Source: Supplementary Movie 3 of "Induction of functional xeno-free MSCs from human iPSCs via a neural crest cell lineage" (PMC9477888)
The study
The authors derive mesenchymal stromal cells from human induced pluripotent stem cells through a neural crest stage in xeno-free medium (XF-iMSCs), and test what these cells do in bone and skeletal muscle repair models in mice. They also use cultured mouse muscle precursor cells to test whether anything XF-iMSCs release into the medium affects those cells.

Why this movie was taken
It is one of a set of films of primary myoblasts from newborn C57BL/6 mice, grown on Matrigel-coated plates for 3 days in different media. Here the medium is differentiation medium (DM: high-glucose DMEM with 5% horse serum) previously incubated with XF-iMSCs for 48 h. Companion movies show proliferation medium, plain DM, and DM with an added protein. The text mentions treatment with fresh medium before movement was compared. Phase contrast, a single greyscale field, no fluorescent marker, no labels. Movement was analysed in ImageJ with a TPIV plugin. 200 frames; frame interval, duration and scale are not stated.

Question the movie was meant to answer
Do the cells in this medium move during filming and, if so, which ones, how, and how often?

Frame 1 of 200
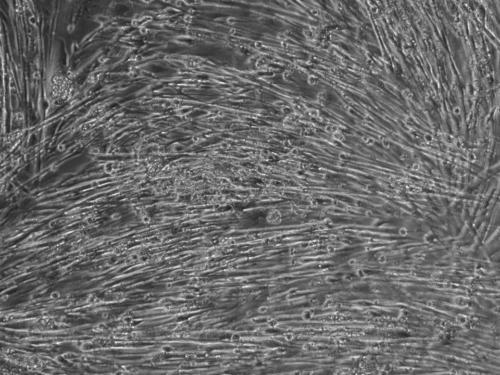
These newborn-mouse myoblasts have left the dispersed, single-cell state and formed a crowded, aligned sheet. Long, thin, phase-bright cells run in parallel bundles that arch across the culture and meet differently oriented bundles at its edges. Such alignment suits fusion, because in low serum myoblasts normally exit the cell cycle, switch on myogenin and muscle myosin, line up and merge into multinucleated myotubes. Many of these are probably myotubes, but nuclei and cross-striations are not resolved, so some could be unfused myocytes or elongated fibroblasts.

Small round cells lie on or between the bundles, perhaps loosely attached, unfused or dying, and granular clumps are probably dead-cell remains.

Mature myotubes can twitch without nerve: in other cultures, spontaneous depolarisation opens sarcoplasmic reticulum calcium stores through the Cav1.1–RyR1 coupling, and calcium lets myosin pull on actin. Contraction therefore reports working membrane, calcium stores and sarcomeres together. The experiment asks whether factors released by XF-iMSCs bring the cells to that stage. A single frame cannot show contraction. Brief, repeated shortening along the bundle axis that returns to its starting position would indicate twitching; slow, lasting displacement would suggest migration, and neighbours or debris may simply be dragged.

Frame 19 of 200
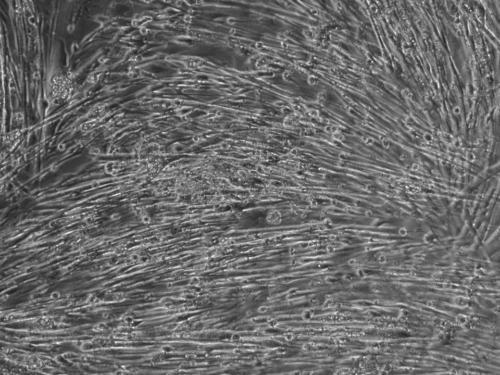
The sheet is already contracting, and together. Long cells across more than half of the field shift and spring back, with pulls culminating near frames 2, 5–6, 9, 15 and 19 and a nearly complete rest at 12–13. The fibres on the arch's left flank move furthest, toward its middle, carrying the paired round cells beside the open gap by up to about a sixth of their diameter. The upper arch, the upright bundles and the fibres at the opposite edge move in their own directions, while one corner of the sheet stays still, so the culture is not simply shifting.

Such brief, reversible, directed pulls are what twitching myotubes produce: calcium release lets myosin pull, then calcium reuptake and elastic neighbours restore length. Crawling would accumulate displacement, and none is seen. Between pulls three or four frames apart the flank keeps over half its displacement, so successive twitches probably partly summate.

A band below the gap misses the pull at 5–6 that its neighbours make, so it is probably activated separately rather than dragged.

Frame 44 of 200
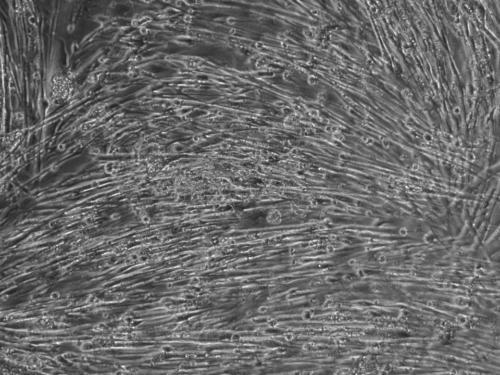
The myotube sheet contracts steadily, with seven pulls of the arch's central band peaking near frames 22, 25, 29, 32, 36, 39 and 43. The left flank moves toward the arch's middle each time, with the paired round cells riding on it. The upper arch, the upright bundles and the opposite edge move in the same rhythm, while the quiet corner still does not move.

Pulls arrive every three or four frames, and the fibres often begin the next before they have relaxed. The sheet therefore stays partly shortened, as in an unfused tetanus, probably because calcium is not fully cleared between releases.

The lower flank, below the gap, behaves differently: it contracts clearly near 26, 30, 36 and 40 and relaxes through the pulls at 22, 32 and 43. Bundles merely dragged by the central band would move at every pull, so these fibres probably contract themselves and fail to be activated at some beats. A long refractory period or weak electrical coupling between bundles could cause this. No cell travels to a new place.

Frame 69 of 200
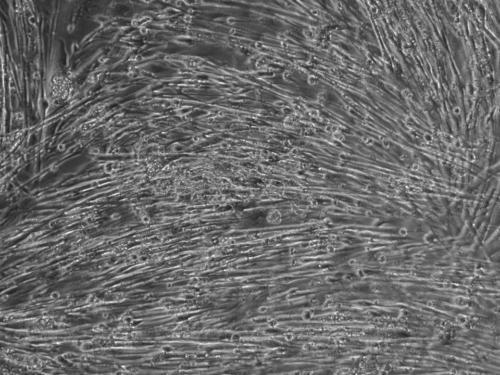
The sheet goes on contracting at the same pace, with seven pulls of the arch's central band near frames 46, 50, 53, 56, 60, 64 and 67. Its left flank slides toward the middle with the paired round cells, and fibres on the other side of the granular middle move back toward them, so the band draws together along its length by roughly 3%. Opposed movement of its two ends is real shortening; a focus change or a shift of the culture would not produce it. The upper arch, the upright bundles and the far edge keep time with these pulls.

Relaxation between pulls is again incomplete, going furthest near frames 48 and 69. The mechanics suit repeated action potentials and calcium release in myotubes with assembled sarcomeres, though none of these is visible.

The band below the gap follows the pulls at 46, 50, 56 and 64 and stays relaxed through 53, 60 and 67, close to every second one. Alternation like this suggests that activation fails to reach or re-excite those fibres at this rate.

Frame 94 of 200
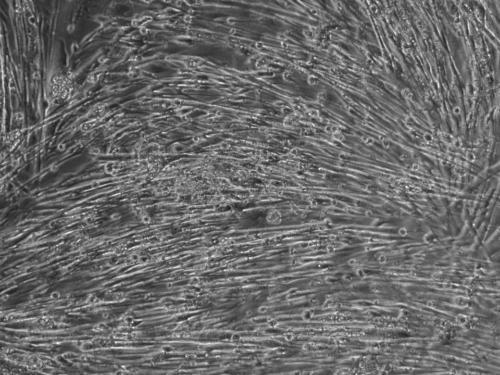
The contracting sheet slows down. Pulls near frames 70, 74 and 77 keep the earlier pace. After relaxing by 81, the sheet contracts from 82, rests from about 89 to 92, and contracts again at 93–94.

The pull that begins at 82 is unusual. The upper arch and upright bundles peak near 83–84 and start to let go, but the central band, with the paired round cells and the granular cluster at its left end, moves further and peaks at 85, with larger displacement than any single pull here. A second activation of this band before it had relaxed, adding to the first, is the simplest reading.

The following relaxation loses about half of the displacement in two frames, then settles slowly, as expected if calcium is pumped away first and stretched neighbours and matrix recoil more slowly. The cluster, seen at rest here, is broad and bright-edged; under pull it becomes narrower and indistinct, as at frame 94.

At 93 the central band is already displaced while the upper arch lags by about half a frame or more, so activation probably begins in or near the central band.

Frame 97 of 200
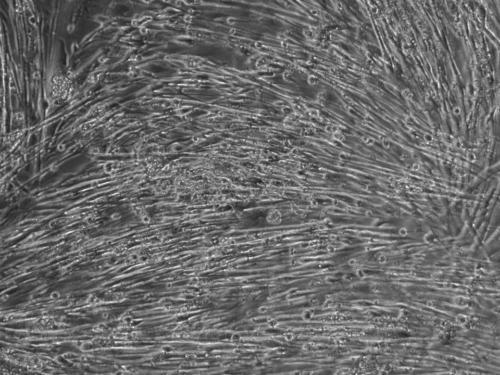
The myotubes relax from the contraction that peaked near frame 94. The left flank slides back from the arch's middle, most of the way in two frames, and the paired round cells return toward the open gap. The granular cluster regains its broad, bright-edged resting form. The upper arch, the upright bundles and the fibres at the opposite edge recover over the same frames, so most of the sheet lets go together.

Calcium is probably being pumped back into the sarcoplasmic reticulum, releasing myosin from actin, while elastic neighbours and Matrigel stretch the fibres back to length. The displacement falls quickly at first and more slowly as it nears rest, and it took longer than the one-to-two-frame pull at 93–94. Fast activation and slower recovery are typical of a muscle twitch. The cells return to the positions they held before the pull, so none of this is migration.

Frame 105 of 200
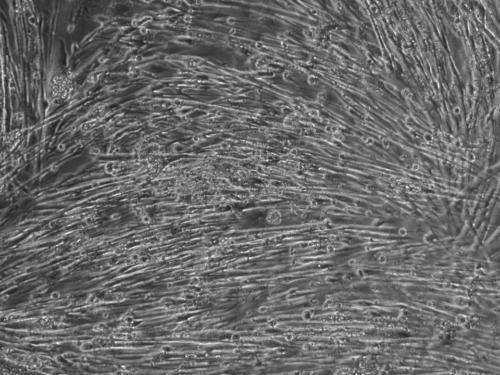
The sheet rests until frame 99 and then contracts twice. A slight shift appears at 100, and the first pull is complete at 101–102. The central band relaxes about two-thirds of the way by 103, and a second pull peaks near 105. Each time the left flank and its paired round cells move toward the arch's middle and the granular cluster loses its bright edge and narrows; at rest and again at 103 the cluster is broader and sharply outlined.

The upper arch, the upright bundles and the band below the gap contract in both pulls. The band below the gap missed many earlier ones, so it probably follows more reliably after a pause, as cells do when their membrane has had time to recover.

The second pull starts from a partly shortened state, so calcium from the first was probably not yet cleared. The large granular clump barely moves, consistent with debris or rounded cells anchored away from the pulling fibres.

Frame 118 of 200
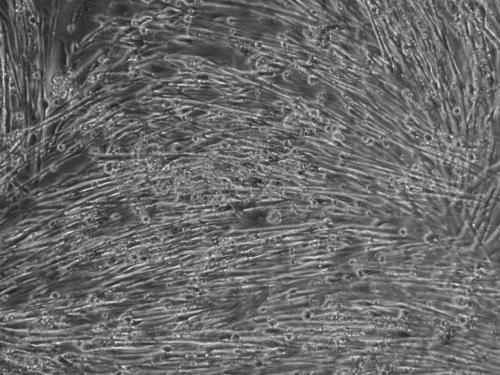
The sheet contracts three more times, near frames 109, 113 and 115, then relaxes from 116 and is nearly at rest by 118. Before this the fibres finish letting go of the pull at 105. In the left flank the paired round cells swing toward the arch's middle at each pull and back toward the gap between them; the granular cluster is narrow and indistinct when pulled and bright-edged when released.

The last two pulls divide the sheet. The central band takes part in both, and its displacement is greatest at 115, where the second pull adds to the first. The band below the gap contracts at 113–114 and is relaxing by 115. The upper arch and the upright bundles stay nearly relaxed at 113 and contract at 115. Neighbouring bundles can therefore be activated separately, which a tug transmitted through the matrix, a focus change or a moving dish would not explain.

Partial electrical coupling, with some bundles refractory when a signal arrives, is a likely cause. No cell has moved on.

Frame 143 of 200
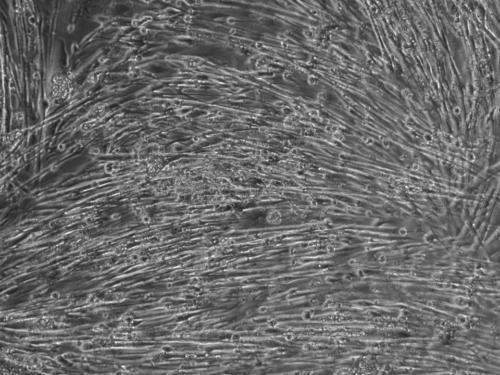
The sheet rests through frame 125 and then contracts in three separated episodes, at 126–129, 133–136 and 141–143. The long rest shows the unloaded state: the granular cluster is broad and bright-edged and the paired round cells lie nearest the open gap. Through most of the field, the cells come back to these positions between episodes.

The first two episodes are double in the arch's central band, which pulls, slackens slightly, then pulls further, peaking at 129 and at 136. The upper arch, the upright bundles and the band below the gap contract only once in each, near 127 and 134–135. The central fibres are probably re-excited before they have relaxed, and their neighbours are not, either because they are refractory or because the second signal fails to reach them. The third episode is a single pull in all of them, and the fibres are still partly shortened at 143.

Contraction is now episodic rather than nearly continuous, and the band below the gap follows every episode. This suggests that its earlier missed pulls reflected the fast pace, not a permanent lack of contractile machinery.

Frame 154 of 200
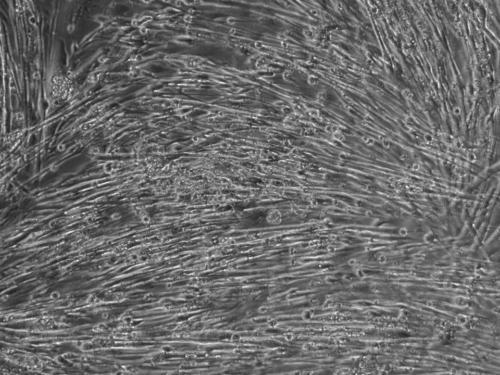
The sheet finishes relaxing from the previous pull by about frame 147, twitches once at 148–149, and is nearly at rest again by 153–154. The left flank and its paired round cells jump toward the arch's middle within one frame, move slightly further in the next, and take about three frames to return. The upper arch, the upright bundles and the band below the gap take part, most of them reaching their peak at 149; the central band is already well displaced at 148, when the upper arch is only beginning to move.

This short lead, about a frame, suggests that activation starts in or near the central band and spreads outward, though the frame spacing is too coarse to trace a path. The fast pull and slower return suit calcium release followed by reuptake and elastic recoil.

The granular cluster goes from broad and bright-edged to narrow and indistinct, then back, simply following the fibres beneath it. Directed movement in different bundles makes brief defocus an unlikely explanation, and no cell migrates.

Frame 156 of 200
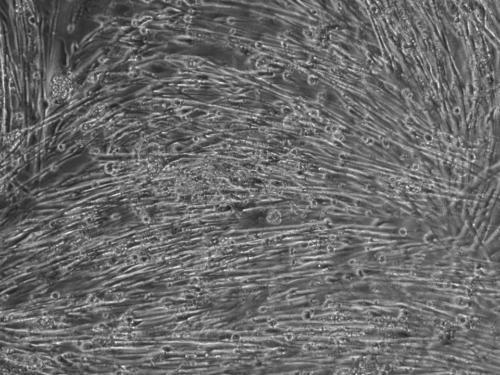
Another contraction of the whole sheet begins. The left flank of the arch starts to shift at frame 155 and covers most of its path by 156, carrying the paired round cells away from the open gap, while the granular cluster loses its bright edge and narrows. The upper arch, the upright bundles and the fibres at the opposite edge move in the same frame, each in its own direction, and the large granular clump is nearly still.

An abrupt start shared by distant, differently oriented bundles suits an electrical signal that reaches many myotubes almost together, with calcium release and myosin pulling in each. In rat myotube cultures without neurons, bursts of action potentials also occurred together across the electrode array, and were attributed to electrical coupling between incompletely fused cells (PMC5095645). Coupling is not visible here, so its role remains a guess. Recovery is not yet seen.

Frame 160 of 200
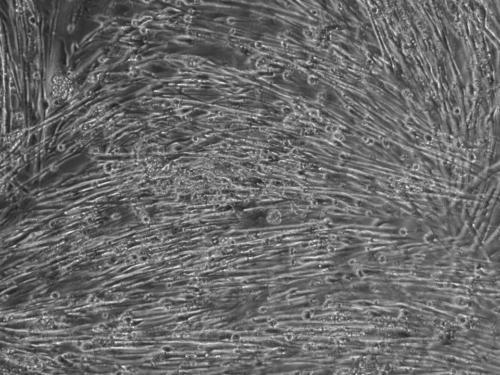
The sheet relaxes, completing the twitch that began at frame 155–156. The left flank is already returning at 157, has lost well over half of its displacement by 158 and is close to rest by 160. The paired round cells settle back toward the open gap, and the granular cluster regains its broad, bright-edged form. The upper arch and the upright bundles reach their peak about a frame later, near 157, and then recover in the same way.

The return is fast at first and slow at the end, as expected if calcium reuptake frees the cross-bridges quickly while stretched neighbours and Matrigel recoil viscoelastically. The pull took about one to two frames and the recovery about three, the asymmetry of a muscle twitch.

The two ends of the central band, which had drawn together by about 2%, separate again. The fibres have therefore shortened and lengthened as a group, though one myotube cannot be isolated within the band.

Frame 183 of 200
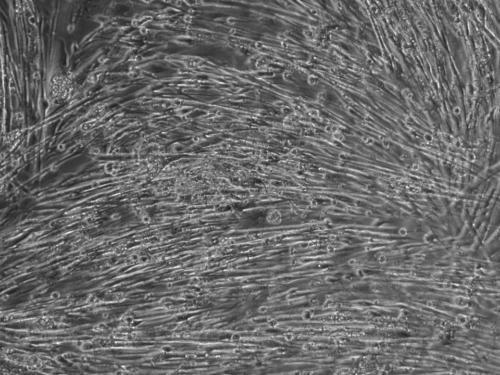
The myotubes rest for about twenty frames and then contract again. From 161 to 181 nothing twitches anywhere in the sheet; the fibres only creep through the last small part of their relaxation. The fibres are followed at every frame, so a hidden twitch of the earlier kind is unlikely. This rest matters as a control: the loose cells and granular material hold still when the fibres do, so the movements seen before were not flicker or focus drift.

The new contraction starts at 182 in the arch's central band, where the left flank and paired round cells shift toward the middle. The upper arch, the upright bundles and the band below the gap follow at 183. The lead of about half a frame again places the start in or near the central band.

A silent spell followed by a full-sized pull suggests that the machinery was intact and the trigger was missing, probably because the membrane of the leading cells stayed below threshold. The quiet corner of the sheet still does not move.

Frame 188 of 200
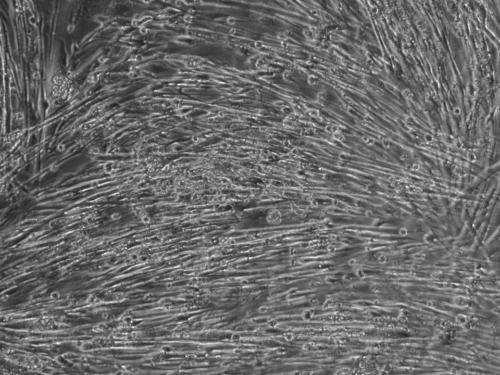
The central band pulls a second time before it has relaxed, and then the sheet lets go. After a slight slackening at frame 184, the left flank and its paired round cells move further toward the arch's middle, peak at 185 and return mainly between 186 and 188. The granular cluster follows, briefly sharper at 184, indistinct at 185–186, and bright-edged again by 187–188.

The upper arch, the upright bundles and the band below the gap do not repeat the pull. They peak at 183–184 and relax steadily. The second pull is thus confined to the central band, which moves further than in the first, so its twitches add together, probably because calcium was still raised when the next release came.

The pattern recalls the double pulls near frames 129 and 136. The same band seems able to fire twice in quick succession, whereas its neighbours fire once, perhaps because they recover more slowly or receive a weaker signal.

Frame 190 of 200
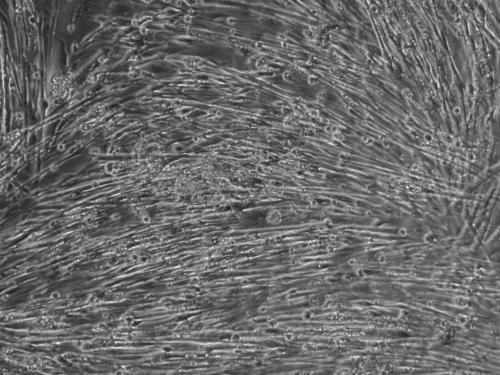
The sheet contracts again almost as soon as it has relaxed. The left flank and the paired round cells make most of their movement toward the arch's middle at frame 189 and reach their peak at 190. The upper arch, the upright bundles and the band below the gap hardly move at 189 and are fully displaced at 190. The central band therefore leads by roughly half a frame to a frame, as in earlier contractions that followed a rest.

A repeatable lead makes a pacemaking region in or next to the central band likely, with electrical coupling passing the signal to neighbours. Tension transmitted through the matrix could also trigger them by stretching their membranes, which the movie cannot exclude.

The pull starts five frames after the central band's last peak, so the long rest before 182 was not the start of a lasting arrest. The granular cluster loses its bright outline with the pull, and no cell migrates.

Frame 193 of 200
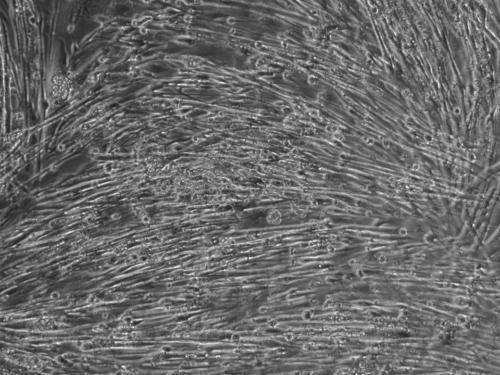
The sheet relaxes from the pull that peaked at frame 190. The paired round cells drift back toward the open gap, losing about a third of their displacement by 191, three-quarters by 192, and nearly all by 193, as the granular cluster regains its bright edge. The upper arch, the upright bundles and the band below the gap recover over the same frames.

Recovery takes about three frames against one or two for the pull. Calcium release through the ryanodine receptor is fast in muscle, whereas pumping calcium back, detaching cross-bridges and elastic recoil are slower, so the asymmetry fits a twitch. The coarse frame spacing leaves the exact ratio open.

The cells return to the places they held at rest before, so the bundles shorten and lengthen without slipping over one another. The round cells and debris make no movement of their own and are best read as passengers.

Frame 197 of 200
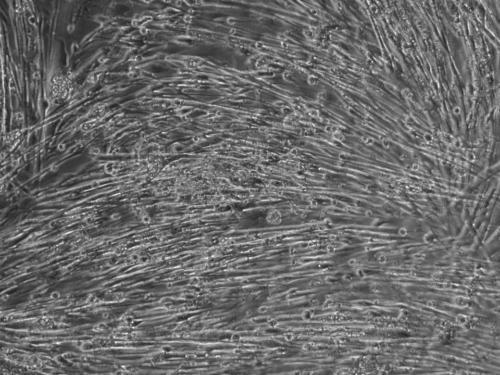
The sheet rests through frame 195 and contracts again. The left flank and the paired round cells travel nearly the whole way toward the arch's middle in one frame, at 196, and hold there at 197. The upper arch and the upright bundles have hardly moved at 196 and reach their displacement at 197; the band below the gap and the opposite edge come between. The granular cluster narrows and loses its bright edge as the fibres beneath it pull.

The single-frame onset in the leading band supports fast activation, and the delay elsewhere again suggests that the signal begins in or near this band and reaches outer bundles later. Recovery is not yet seen.

The interval from the last peak is seven frames, much like that between the separate pulls around frames 134–157 and about twice the spacing in the first third of the movie. Activity is therefore less frequent now than at the start.

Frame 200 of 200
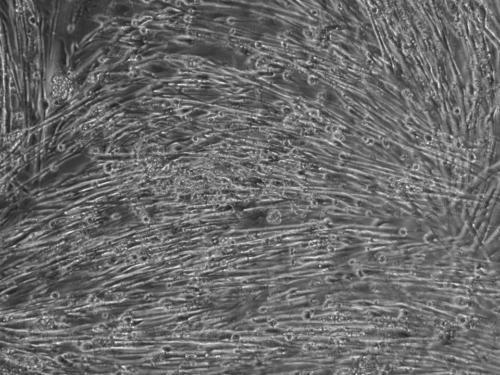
The sheet relaxes from the contraction at 196–197. The left flank and the paired round cells lose about half of their displacement by frame 198 and are close to rest by 200, as the granular cluster regains its bright edge. The upper arch and the upright bundles peak at 197 and recover alongside. A one-frame pull and a three-frame recovery in the central band fit a twitch, with slow calcium reuptake and elastic recoil.

Across the movie, most of the sheet has twitched about 35 times. The first 80 frames hold about 22 pulls, three or four frames apart with incomplete relaxation; later they become separate, mostly four to eight frames apart, with one silence of about twenty frames. The central band usually leads after a rest and sometimes pulls twice, the band below the gap misses many of the early pulls, and one corner barely moves.

The cells return to the same places at every rest, so none visibly migrates. Calcium, voltage and striations are not visible, and without a frame interval no rate per second can be given.

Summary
Newborn-mouse myoblasts have formed a crowded, aligned sheet that contracts almost throughout the movie. More than half of the field moves at most pulls, in directions that differ between bundles, and returns to the same place. The sheet twitches about 35 times. In the first 80 frames there are about 22 pulls, three or four frames apart, with relaxation incomplete between most, as in an unfused tetanus. Pulls then separate: the sheet rests near frames 89–92, 98–99 and 119–125, twitches in single or double events, is silent from 161 to 181, and contracts again near 183, 190 and 197.

The arch's central band moves furthest. Its left flank and opposite side draw together by about 2–3%, then part. In well-separated twitches the pull takes one or two frames and the recovery about three. The granular cluster is broad and bright-edged at rest and narrow and indistinct under pull; it and the paired round cells are passengers.

The likely mechanism, known from other myotube cultures, is spontaneous depolarisation, calcium release and myosin pulling, then calcium reuptake and elastic recoil. Voltage, calcium and sarcomeres are not visible here.

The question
Yes, the cells move. Most bundles twitch, largely together: the arch, the upright bundles, the fibres at the opposite edge and the band below the gap. One corner barely moves. The movement is reversible shortening, and no cell visibly migrates. Frames 91, 94 and 97 show rest, pull and recovery.

The frequency falls from one pull every three or four frames to one every four to eight, with one gap of 26 frames between pulls. Without a frame interval there is no rate per second, and faster events between frames could be missed early on.

In the companion movies, the proliferation-medium and plain DM fields show no twitch in 200 frames, and the DM + PXDN field twitches about nine times over roughly a fifth of its area. These fields fit an effect of XF-iMSC-conditioned medium on contractility, but one field per condition cannot prove it, and the fields may differ in myotube density.

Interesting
1. Distant bundles twitch nearly together, and after a rest the central band usually leads the upper arch by about half a frame to a frame. This suggests a local pacemaker and electrical coupling. Rat myotube cultures also show bursts across the array, attributed to coupling through incomplete fusion (PMC5095645). The timing is well supported; the cause is a guess, since stretch could also trigger neighbours. Fast calcium imaging with a gap-junction blocker, dye transfer, or cutting the sheet between bundles would test it.

2. Early on, the band below the gap follows 14 of about 22 pulls, missing about every second one for long stretches, and it follows every separate twitch later. Conversely, the central band pulls twice near frames 85, 129, 136 and 185 while its neighbours pull once. Rate-dependent failure of excitation would explain both. Confidence in the pattern is high, in the cause low. Pacing the culture at rising rates with a voltage dye would test it.

3. Activity passes from nearly continuous to episodic, with a silence that ends in a full-sized pull. The trigger rather than the contractile machinery may therefore change, through sodium-channel inactivation, calcium-store depletion, or recovery from the earlier change to fresh medium. Confidence is low with one recording. Longer filming with known time since medium change, calcium imaging, and tetrodotoxin or N-benzyl-p-toluenesulfonamide would separate these.

